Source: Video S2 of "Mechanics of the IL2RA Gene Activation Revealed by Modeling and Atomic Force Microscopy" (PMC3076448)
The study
The authors combine computer modelling and atomic force microscopy (AFM) in liquid to examine the structure and dynamics of DNA from the promoter region of the human IL2RA gene, and how proteins and nucleosomes sit on it.

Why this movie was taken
It is one of three time-lapse series following single naked DNA molecules, with no proteins added and no cells. The molecule is a linear 1290 bp IL2RA fragment (PCR product from human genomic DNA), lying on mica in aqueous buffer with 0.1 mM NiCl2, which holds it loosely so it can still move. There is no fluorescent label: AFM records surface height, so brighter should mean higher (the gold colour scale is not explained). Single panel. Scanning ran top to bottom, one image every 37 s. The file has many more frames than the roughly 10 scans per series mentioned in the methods, so some may be repeated or interpolated; this is unsure. No clock or scale bar is visible; at 0.36 nm per bp the fragment would be about 460 nm long.

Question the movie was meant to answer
Does the shape of a single promoter DNA molecule change over time, and if so, where along it and how?

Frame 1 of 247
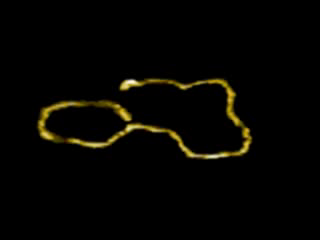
The system is one bare double helix, 1290 bp of the human IL2RA promoter, with two free ends. In T cells, this region binds transcription factors and nucleosomes that control production of the IL-2 receptor alpha chain. None are present here, so any movement must come from the DNA itself, thermal agitation, its hold on the surface, or the scanning tip. Nickel ions bridge the negatively charged phosphates to negatively charged mica, probably weakly enough for segments to detach, shift and re-bind. DNA is stiff over about 50 nm (roughly 150 bp), so it normally makes gentle curves; tighter bends can reflect thermal fluctuation, flexible or intrinsically curved sequence, or surface pinning. The experiment asks which segments keep their shape and which move.

At the start, the molecule lies as an open, winding contour that does not cross itself. One end curls back almost to touch an internal segment, leaving a small gap and enclosing about two-fifths of the length in a nearly closed loop. The other end is free and carries a thicker, higher tip, perhaps a small fold or a loosely held terminus. The rest alternates smooth arcs with sharper bends. The image does not show which end is which in the gene, so bends cannot yet be assigned to sequences.

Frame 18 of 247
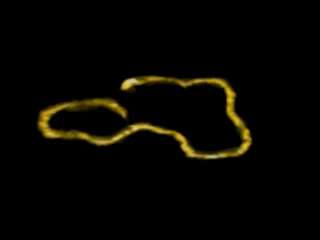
The molecule is shifting locally while keeping its overall fold, and the looped end is the most mobile part. This end draws back from the internal segment, so the gap between them widens. The arm behind it arches outward near the tip, and the lower side of the loop moves inward. The internal segment opposite the tip also changes, its sharp corner relaxing into a broader arch. If the whole contour is about 460 nm, these shifts are only a few nanometres.

Thermal agitation probably moves short segments between surface contacts, with a free end less constrained because it is tethered on one side only. Dragging by the tip remains possible. The far half holds its main bends with only slight shifts, and the other, higher terminus barely moves, suggesting firmer attachment there.

The faint second contour beside the loop's arms probably comes from blending successive scans, so it is not evidence of strand separation, and the smooth pace is not a real speed.

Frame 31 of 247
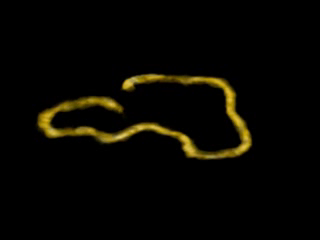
The looped end keeps opening away from the internal segment, and the change now extends along the loop's lower arm. The terminus draws back by about another 6 nm (assuming a 460 nm contour). The faint remnant at its old position is probably left over from blended scans, so it is not evidence that the end is lifting off. Meanwhile, part of the lower arm bows into the loop beside the existing outward dip, making a tighter S-shaped wave. Short stretches probably let go of the nickel-bridged surface and re-bind nearby, with the bow taking up some of the length lost at the tip.

The far half is less fixed than I suggested: the small notch in the arm behind the higher terminus flattens, so that bend was probably a passing fluctuation or a weak surface contact rather than a rigid sequence-set kink. That terminus stays in place but looks lower, perhaps settling onto the mica. The large corners beyond it persist, consistent with firmer pinning or intrinsic curvature, which this movie cannot yet separate.

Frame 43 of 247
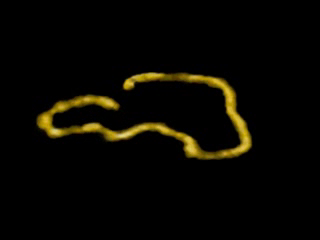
The near half of the molecule is now shifting partly along its own path. On one side of the loop's turn, the free terminus draws back by roughly another 4 to 5 nm (assuming a 460 nm contour). On the other, the inward bow of the lower arm and the dip beside it move at least as far toward the middle of the molecule, and the bow becomes higher and sharper. The turn itself stays nearly in place, as if DNA were slipping around it. At the corner where the lower arm meets the bottom stretch, a bump now stands out, perhaps where arriving length is held up. Short stretches are probably releasing from nickel bridges and re-binding, though tip dragging remains possible; in other work, DNA held weakly on mica by cobalt ions sometimes moved with the scanning tip (PMC12478299).

The bow does not account for all the lost length: the traced contour is about 8% shorter than at the start. Some DNA is probably packed into the bump, lifted off the surface, or hidden in small bends that the now much broader trace smooths over.

The terminus looks blunt and well resolved, so it has probably re-bound. The far corners barely move, which argues against overall image drift.

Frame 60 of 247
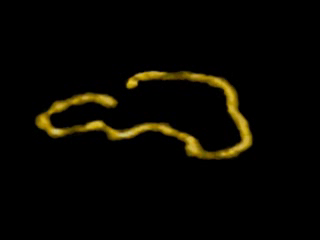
Movement now passes from one end of the molecule to the other, as the lower arm settles and the far end begins to shift. Early in the interval, the looped terminus draws back by about another 2 nm (assuming a 460 nm contour), while the bow and dip in the lower arm slide about 3 nm toward the middle. These two bends then hold almost still, suggesting that they have re-bound in a temporarily stable position. The terminus instead changes direction: it stops shortening the arm and swings about 2 nm away from the lower arm.

Later, the higher terminus draws back about 2 to 3 nm toward its own arm, and the upper far corner bulges slightly outward. The near terminus does not share that sideways shift, arguing against simple image drift. The far arm is probably slipping along its path between weak nickel contacts, though tip dragging remains possible. This revises my earlier view that this terminus was firmly attached. The lower far corner remains the steadier bend.

The change of direction probably marks one original scan between blended ones, so neither its sharpness nor the steady creep around it gives a real speed.

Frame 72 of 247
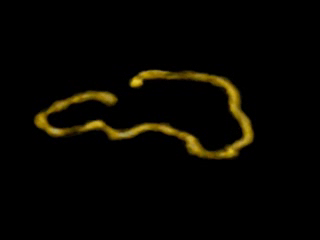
The far arm keeps slipping along its own path, and part of the bend I called steadier now gives way. The hooked terminus draws back another 4 nm or so (assuming a 460 nm contour) and becomes a rounder knob. The DNA between the two far corners bows outward by about 2 nm. Beside the lower far corner, a smooth arc sharpens into a kink that stands out more as the rest of the contour dims. At the other end of the bottom stretch, the bump where the lower arm arrives begins to flatten, its outer edge pulling in by about 2 nm. Length fed in from the hooked end is probably stored in the outward bow and as a small buckle at the kink, and length released from the bump may add to it. A local soft sequence or pushing by the tip could also produce the kink, and blended scans could exaggerate it.

The near terminus and its arm shift outward by 2 to 3 nm, widening the loop. The upper parts of both arms shift the same way, so slight early-scan drift may contribute. The bow and dip in the lower arm barely move, suggesting they remain bound.

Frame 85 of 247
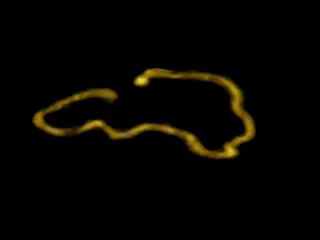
The far arm continues to slip, and the kink beside the lower far corner tightens from a small buckle into a compact zigzag. The hooked terminus draws back by about another 5 nm (assuming a 460 nm contour), the upper far corner and the bend below it push outward by roughly 2 to 3 nm, and the kink becomes higher while its outer edge stays in place. At the same time, the bump at the corner where the lower arm meets the bottom stretch flattens further, and that corner pulls inward by 2 to 3 nm. The kink could therefore be fed from both sides: by length slipping in from the hooked end and by length let go from the opening corner. Because these frames probably blend the same two scans as before, the matching pace is not independent support for either source. So sharp a bend in stiff DNA suggests that a short segment has buckled, perhaps partly off the mica. A soft sequence, a tiny self-overlap or tip pushing could look similar.

Meanwhile, the near upper arm swings about 3 nm away from the lower arm and straightens, widening the loop. Its terminus does not share the far terminus's sideways shift, so drift alone cannot explain both. The lower arm's bow and dip remain bound.

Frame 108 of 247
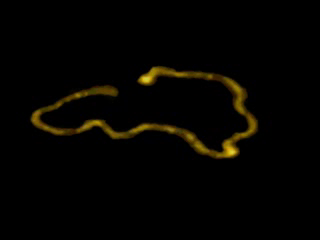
The far arm finishes another slip and then holds, leaving its slack as tighter waves. The hooked terminus draws back about 4 nm (assuming a 460 nm contour). The upper far corner bulges outward by about 3 nm, deepening the S-bend below it, and the kink's inner fold grows sharper and higher while its outer edge stays put. The corner at the other end of the bottom stretch has lost its bump and opens into a gentler curve. This fits a transfer of sharp bending along the bottom stretch as the far arm is compressed against firmer contacts, with the kink probably partly off the mica. The kink persists as the contour becomes crisper and motion stops, so blending alone does not explain it. A local soft sequence or tip pushing could still contribute.

The near arm continues to lift away from the lower arm by about 3 nm, and its loop's turn edges outward, opposite to the far terminus, so uniform drift is not enough. The near terminus becomes lower, but the whole contour has dimmed too, so settling onto the mica is only a possibility. The lower arm stays bound.

The final stillness probably marks an original scan rather than a real rest. If so, the retreat, the bulge, the opening corner and the kink all arose between two scans, and their order is not resolved.

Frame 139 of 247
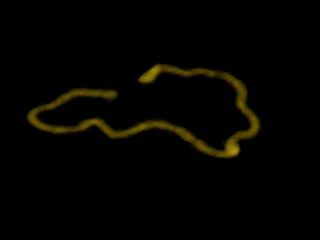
The molecule leaves its brief stop and begins redistributing slack without further retreat of either end. The near arm bends into a shoulder about 2 to 3 nm outward (assuming a 460 nm contour), its terminus swings about 2 nm toward the lower arm, and the loop's turn pushes outward by about 3 nm. The lower arm's bow shifts about 2 nm toward the turn, so this stretch is less firmly bound than I suggested, while the neighbouring dip holds.

In the far arm, the straight stretch behind the hooked terminus becomes a shallow wave, and the bump beside the upper corner smooths away. The kink rounds but persists, so some stored length may be passing into gentler curves as weak nickel contacts release and re-form. Tip pushing remains possible. The lower far corner moves outward, opposite to the loop's turn, which uniform drift cannot explain.

The whole contour dims, and the hooked knob and the kink lose more than the rest. They may have flattened toward the mica, but the contour also broadens, so a blunter or more forceful tip could lower the tallest features in the same way.

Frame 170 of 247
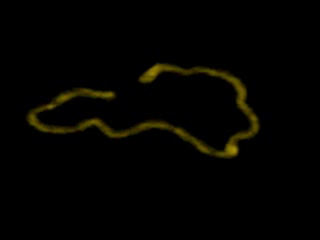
The molecule enters a quieter phase: most of its length keeps its path, and the clearest rearrangements are in the near arm and at the kink. The near arm's shoulder moves about 3 nm toward its terminus (assuming a 460 nm contour) as that terminus draws back by about 2 nm, making the arm wavier. A short stretch near the loop's turn narrows to a small high point, perhaps a slight bend between new nickel contacts, or a brief tip disturbance.

The kink contracts into a compact, high knob with a slimmer neck. Its survival argues against my suggestion that its stored length was draining into gentler curves; a small buckle or self-overlap probably remains trapped there, though a soft sequence could also hold it. The lower arm's bow and dip, the far corners and the hooked terminus shift by about 1 nm or less, suggesting that they are bound for now.

The whole contour thins together late on, probably because a sharper scan is emerging, so the thinning is not DNA stretching.

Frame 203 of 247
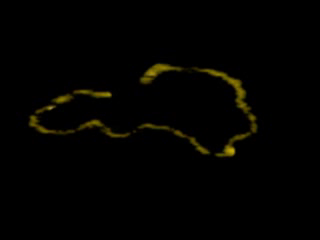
The molecule largely holds its overall fold, suggesting that most surface contacts persist while short stretches shift between them. The near terminus draws back steadily by up to about 3 nm (assuming a 460 nm contour), though its narrowing outline accounts for some of this. The shallow wave behind the hooked terminus flattens by about 2 nm, so that bend was probably a passing fluctuation rather than a fixed curve.

The contour gradually thins and breaks up in the near arm, in the lower arm beyond the dip and beside the kink. The pieces stay aligned, so this is probably not cutting: a scan with poorer tip tracking or lower recorded height is emerging from the blend. The stepped edges, including those below the upper far corner, could reflect DNA jitter between scan lines or tip disturbance.

The kink's knob remains high while its neighbours fade, supporting a trapped buckle or self-overlap over a blending effect. The hooked terminus also stays thick and nearly in place, consistent with a small fold there.

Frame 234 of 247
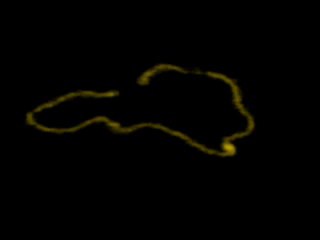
The molecule re-extends its near end and smooths its far arm, showing that the near end's latest small retreat was reversible, although its larger early retreat is not undone. Beyond the old near tip, a fainter terminus emerges about 6 nm farther out (assuming a 460 nm contour). The loop's turn moves about 2 to 3 nm the opposite way, while the lower arm's bow shifts roughly 7 nm toward the middle, the dip beside it becomes about 5 nm shallower and the bow's slope toward the turn straightens. A short raised step forms between bow and dip, perhaps a local buckle, an incompletely blended scan or tip disturbance. Weak nickel contacts probably released and re-formed along this half.

The bulge below the upper far corner draws inward by about 5 nm, so it was not a fixed curve. The kink's knob persists although the knob itself moves about 3 nm and its neck shifts, so the fold travels with the DNA rather than being pinned to one spot on the mica. This still favours a trapped buckle or self-overlap.

Most gaps close, supporting poor tracking rather than cutting; the high point near the turn disappears, so it was transient.

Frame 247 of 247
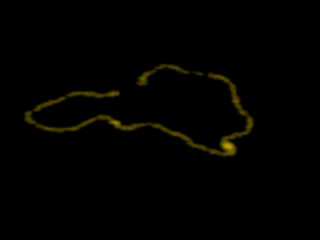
The molecule ends the series still rearranging by small, gradual shifts, with no sign that it has settled. The re-extended near terminus loses its fainter outer step and becomes evenly high, so its return outward was probably real. The raised step between bow and dip sharpens as the contour becomes crisper, which weakens my blending explanation and favours a small local buckle, though tip disturbance remains possible. Beside it, the dip becomes about 2 nm shallower (assuming a 460 nm contour), while the loop's turn edges outward by 1 to 2 nm. The kink's knob also moves by another 1 to 2 nm without opening. The hooked terminus thins and shows a notch, from either a small fold or scan-line jitter. A gap persists in the arm behind it, with aligned ends again suggesting poor tracking.

Overall, the promoter DNA changes shape locally while keeping its fold: both ends and the gentle bends shift, whereas the kink's knob, once formed, persists even as it moves. Without sequence landmarks, this movie cannot tell whether local sequence or surface contacts hold it.

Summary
The system is one bare 1290 bp double helix held on mica by weak nickel bridges. Thermal agitation probably lets short stretches release, shift and re-bind, so the molecule creeps without losing its open, winding fold; tip pushing could contribute, as in other weakly held DNA (PMC12478299). From frames 1 to 43, the looped end draws back by about 16 nm, the lower arm bows inward, and a bump builds where the lower arm meets the bottom stretch. From about frames 60 to 108, the hooked end retreats while the far arm bulges, that bump opens out, and a kink forms near the lower far corner. The kink tightens into a high knob by frame 170 and remains through frame 247, though it moves by several nanometres. The gentle waves are less stable: by frame 234, the near end has undone its latest small retreat and the far arm's bulge has moved back. Late gaps have aligned ends, so they are probably poor tracking rather than cutting. The frames are smooth interpolations between about six original scans, near frames 1, 51, 101, 151, 201 and 247. If these were consecutive at 37 s, the movie covers about three minutes; the paths, order and speeds between scans are not data.

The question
Partly. The shape of this single molecule clearly changes, and locally: both ends shift (frames 1, 43, 85 and 247), the lower arm's bow and dip travel (43, 234), the far arm bulges and relaxes (85, 170, 234), and one sharp kink appears and persists (72 to 247). Changes include end slipping, reversible gentle bending and lasting sharp bending. Regions moving in opposite directions rule out drift alone. Trace width and overall brightness also change along the whole molecule between scans, so small height changes say little. The movie does not say which promoter sequences move, because the ends are not identified, nor whether sequence, surface contacts or the tip cause each change.

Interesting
First, the kink lies about 0.37 of the contour from the hooked end, near a corner already present in frame 1. The study's two other recordings of this fragment show similar features at about 0.42 from one end: one has a kink in every scan, the other forms a bright knob in its last scan. Hidden length in the folds could explain the small difference, so these may be one soft or curved site that buckles under compression; in solution, compressed DNA kinks more easily where base pairing is weak (PMC3834817). Low to moderate confidence, since there are only three molecules and the ends are unmarked; mark one end, map kinks across many molecules, and compare scrambled DNA.

Second, the corner between the lower arm and the bottom stretch does the opposite: it carries a bump in frame 43, loses it by frame 108 as the kink forms, and is a nearly straight slope by frames 170 and 247. Bending, and perhaps stored length, may have passed from this corner to the kink through the stretch between them. Low confidence, because both changes fall between the same two scans; trace curvature against contour position in the original scans, varying scan direction and force.

Third, the hooked end stays thick or folded in most frames while the other is usually simple. A small terminal fold, or material stuck to that end, could explain it. Low confidence; repurify the DNA, trim that end with a restriction enzyme and image at higher resolution.

